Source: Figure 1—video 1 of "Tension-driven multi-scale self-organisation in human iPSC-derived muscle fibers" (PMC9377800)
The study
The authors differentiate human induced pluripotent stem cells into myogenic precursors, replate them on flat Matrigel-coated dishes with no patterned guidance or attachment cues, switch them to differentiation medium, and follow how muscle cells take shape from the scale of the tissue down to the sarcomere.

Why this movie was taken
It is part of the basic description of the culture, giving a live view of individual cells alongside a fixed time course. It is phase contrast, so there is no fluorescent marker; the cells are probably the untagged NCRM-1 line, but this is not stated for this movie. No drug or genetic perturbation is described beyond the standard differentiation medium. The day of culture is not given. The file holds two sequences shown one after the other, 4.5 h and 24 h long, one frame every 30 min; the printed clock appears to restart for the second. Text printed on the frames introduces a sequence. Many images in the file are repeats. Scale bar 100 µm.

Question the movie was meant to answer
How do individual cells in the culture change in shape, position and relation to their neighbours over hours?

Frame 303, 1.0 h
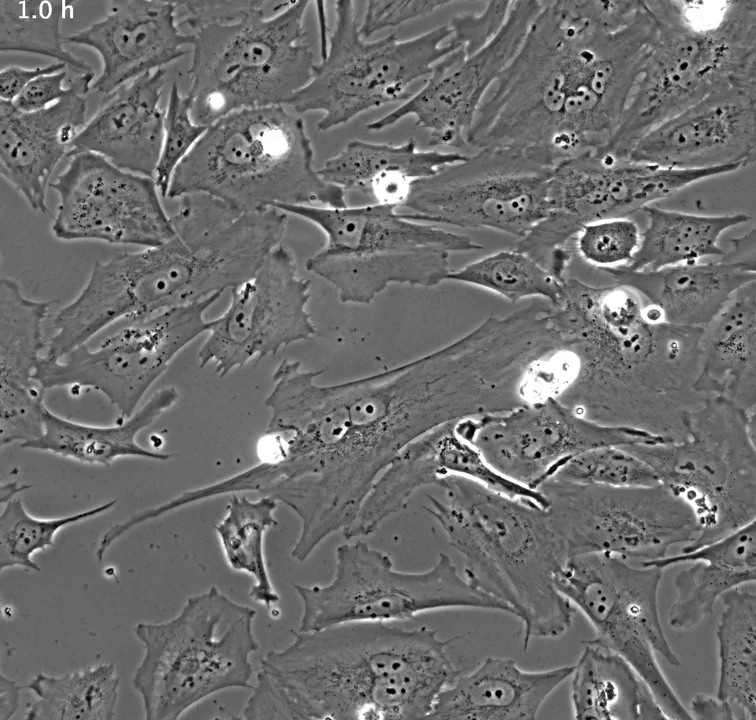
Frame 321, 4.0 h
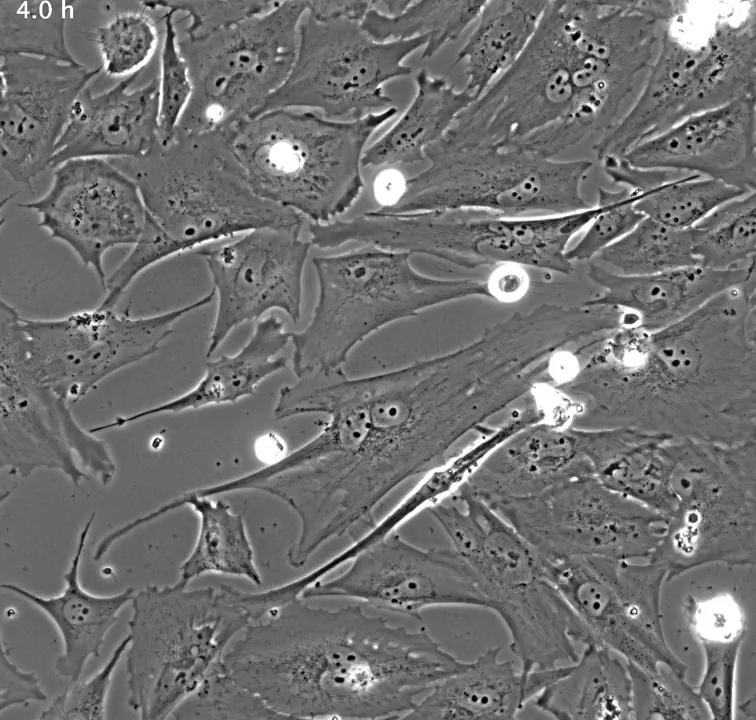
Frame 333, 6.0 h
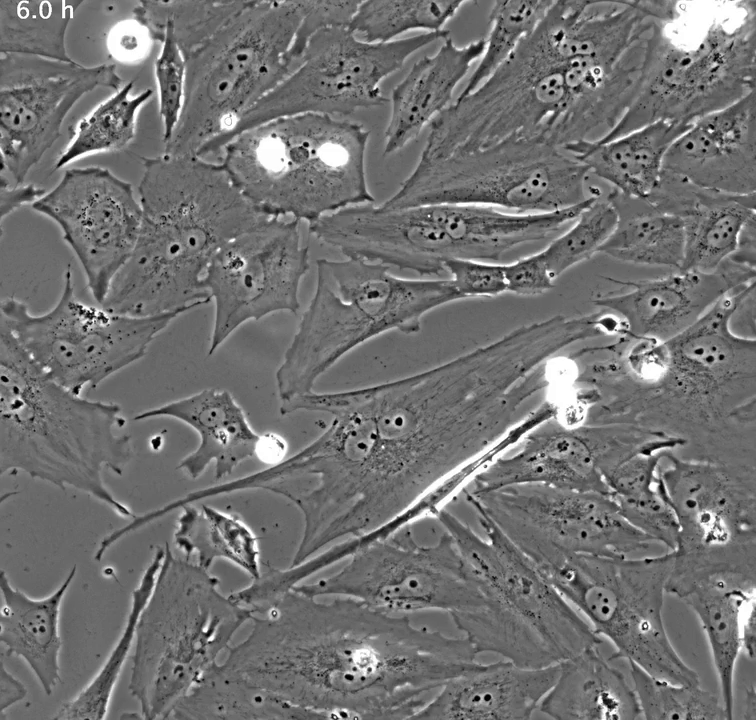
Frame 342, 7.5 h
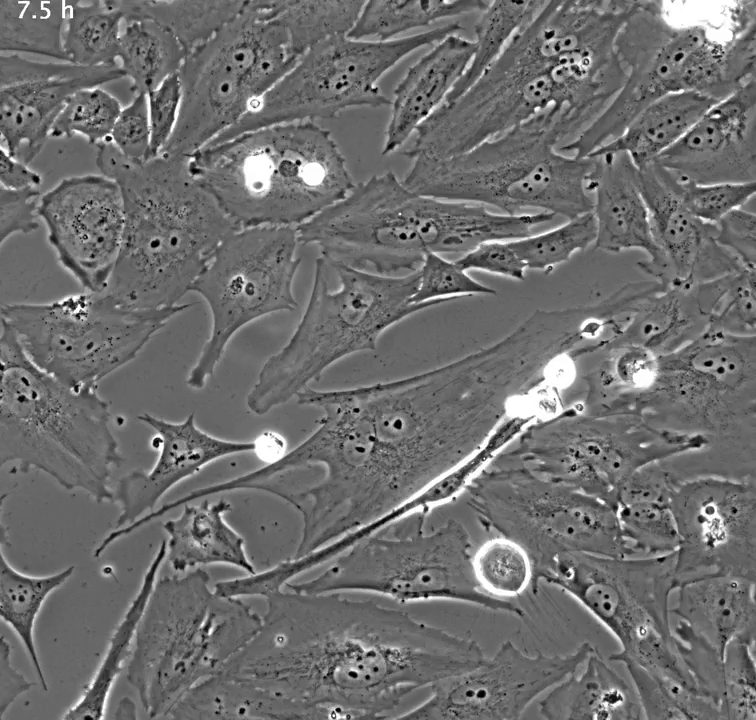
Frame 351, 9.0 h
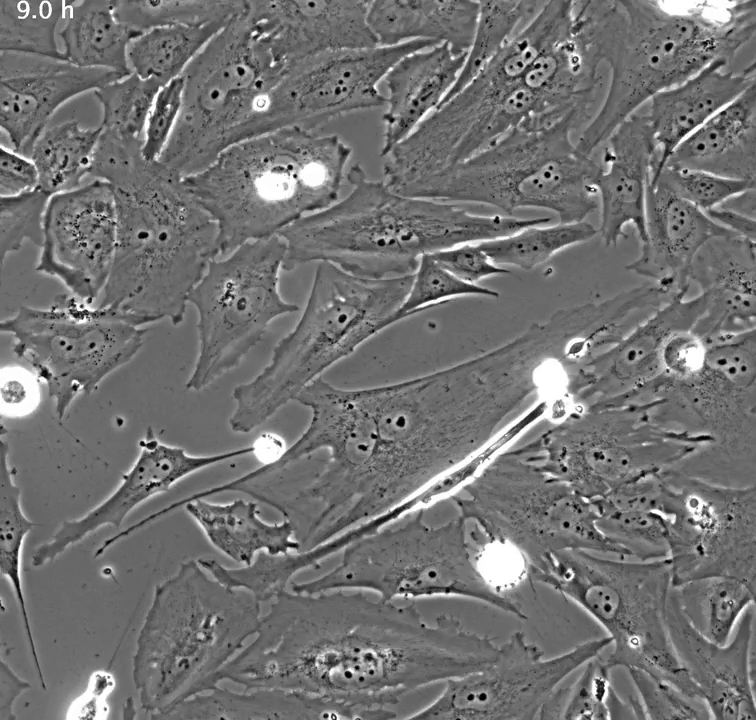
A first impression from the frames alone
An elongating myotube discards its first axis and picks a new one through a three-pronged intermediate. Seen: the outlined cell is already tapered, contracts by 1.0 h, shows three prongs by 2.0 h, loses the original tip, and is a slender two-ended fibre on a different axis by 3.0-4.0 h. Established: migrating and elongating cells can select among competing protrusions by adhesion and cytoskeletal stabilisation. Inference: early myotube polarity is revisable, with competing arms and two surviving, possibly chosen by tension balance or a neighbour's margin. The simple picture of a spindle stretching along a fixed axis does not predict this.

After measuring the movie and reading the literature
Young muscle cell drops one arm, turns axis
While lengthening into a thin fibre, one young human muscle cell pulled in its original pointed arm and grew along two other arms at a different angle, a retraction that the paper's own supplementary figure already marks with arrowheads.

What drives arm choice cannot be tested here: there is no tension, adhesion or membrane reporter, only one elongating cell, and 30-min sampling. What can be seen is sound. In 1 of 1 elongating cell, the outlined one, a broad cell with a tapered south-east arm passes through a three-pronged shape at about 2 h and becomes a slender two-ended fibre at a different angle. Each step is a separate image, and stage shift over this interval is at most 2.2 px. By hand measurement the south-east arm shortens from about 85 to 22 um by 3 h, while the south-west arm grows from about 54 to 141 um, with a dip at 2 h, and the north-east arm from 31 um at 1 h to 88 um at 3 h. The axis turns by roughly 70 degrees. A structure tensor around the cell swings from -29 to +31 degrees.

Three details narrow the meaning. First, the south-west arm is not new: its thin sheet is already inside the authors' outline at 0 h. The cell was multipolar from the start and lost one arm, more than it abandoned a settled bipolar axis. Second, only one nucleus can be made out, with two nucleoli, so the claim that a multinucleate myotube revises its polarity is not established. Third, of three other free cells followed by eye, two pass through multi-pronged shapes and turn, and one roughly keeps its axis. None was seen to become a fibre. This looks like ordinary motile behaviour of young cells in a sparse culture, but gives no rate.

The new arms run along a flat binucleate neighbour textured at about +18 to +29 degrees; the lost arm ran parallel to cells at about -40 degrees. Guidance by a neighbour is plausible, and the paper proposes such cues between bundles, yet a bright gap separates the two cells for part of the time. Cause is untested.

The source paper already shows the event. Figure 1-figure supplement 1B presents this same cell, with solid arrowheads on the elongating ends from 0 h and an empty arrowhead on 'a retracting extension' at 0, 1 and 2 h. The text cites it for dynamic myotube ends; the adhesion figure cited alongside is fixed and does not address arm choice. Zebrafish muscle precursors are known to probe in all directions before elongating. No other movie opened can test repetition. Left as new is only naming and measuring the axis change. How often arms are discarded, and whether neighbours choose the survivors, stays open.

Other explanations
1. Guidance by a neighbour's margin or local alignment. For: the new arms lie along the binucleate flat cell, whose texture is at about +18 to +29 deg over 0-4 h, and the old arm lay parallel to lower-right cells at about -37 to -44 deg; the paper states that neighbouring bundles can offer orientation cues. Against: one cell, and a visible bright gap separates it from the flat cell for part of the time; free cells turn without such a margin. Compatible with the best explanation; about 40% that it contributes.
2. The south-west arm belongs to another cell. For: thin sheets overlap at 1-2.5 h and the 2 h length dips. Against: the authors' 0 h outline includes the sheet, and from 2 h the arm is continuous with the body and later forms the fibre. About 7%.
3. Fusion with a neighbour supplied the new arms. Against: no incoming cell or second nucleus was seen; not excluded at 30 min without a marker. About 8%.
4. The old tip was released by damage or debris. Debris lies at the north-east end, not the lost tip. About 5%.
5. Artefact of drift, splice or repeated frames. Excluded by; below 2%.

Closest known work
Nearest: PMC9377800 (the source, opened): same cell, same retraction, same two elongating ends marked. Left as new: only naming the roughly 70 deg axis change and the measured arm lengths.
PMC2543113 (opened, passages): zebrafish fast muscle precursors extend and retract short protrusions in all directions, then elongate by protrusions along the long axis. Same: multidirectional protrusion before elongation. Differs: in vivo, protrusions under 2 um before elongation, no large arm discarded.
PMC11417883 (opened, passages; review): symmetric myoblasts polarise and extend two opposed leading edges that navigate. Same: two-ended outcome. Differs: no third arm lost in the passages read.
PMC6820726 (opened, passages): myoblast elongation to bipolar shape and contractility on micropatterns. Differs: the shape is imposed.
PMC13594122 (opened; word searches found nothing relevant, abstract opening read): myotube growth reshapes the nematic field in culture. Differs: tissue scale.
PMC7862658 (not opened, abstract only): fly myotubes move as a cluster by filopodia.

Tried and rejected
Automatic segmentation of a free neighbouring cell, meant to measure axis turning as a comparison, failed: the mask covered almost the whole field, so comparison cells are by eye only. A -2 to +21 deg change in the surrounding ring could suggest that the fibre turned its neighbours; dropped, because the ring overlaps the growing fibre and the registration shift is about 22 px between 10.5 and 15 h. The 2 h dip of the south-west arm (103 to 93 um) was not taken as a pause. One free cell that keeps its axis counts against axis change being universal. Searches for three-armed myocytes or arm competition in myotubes gave no closer case.

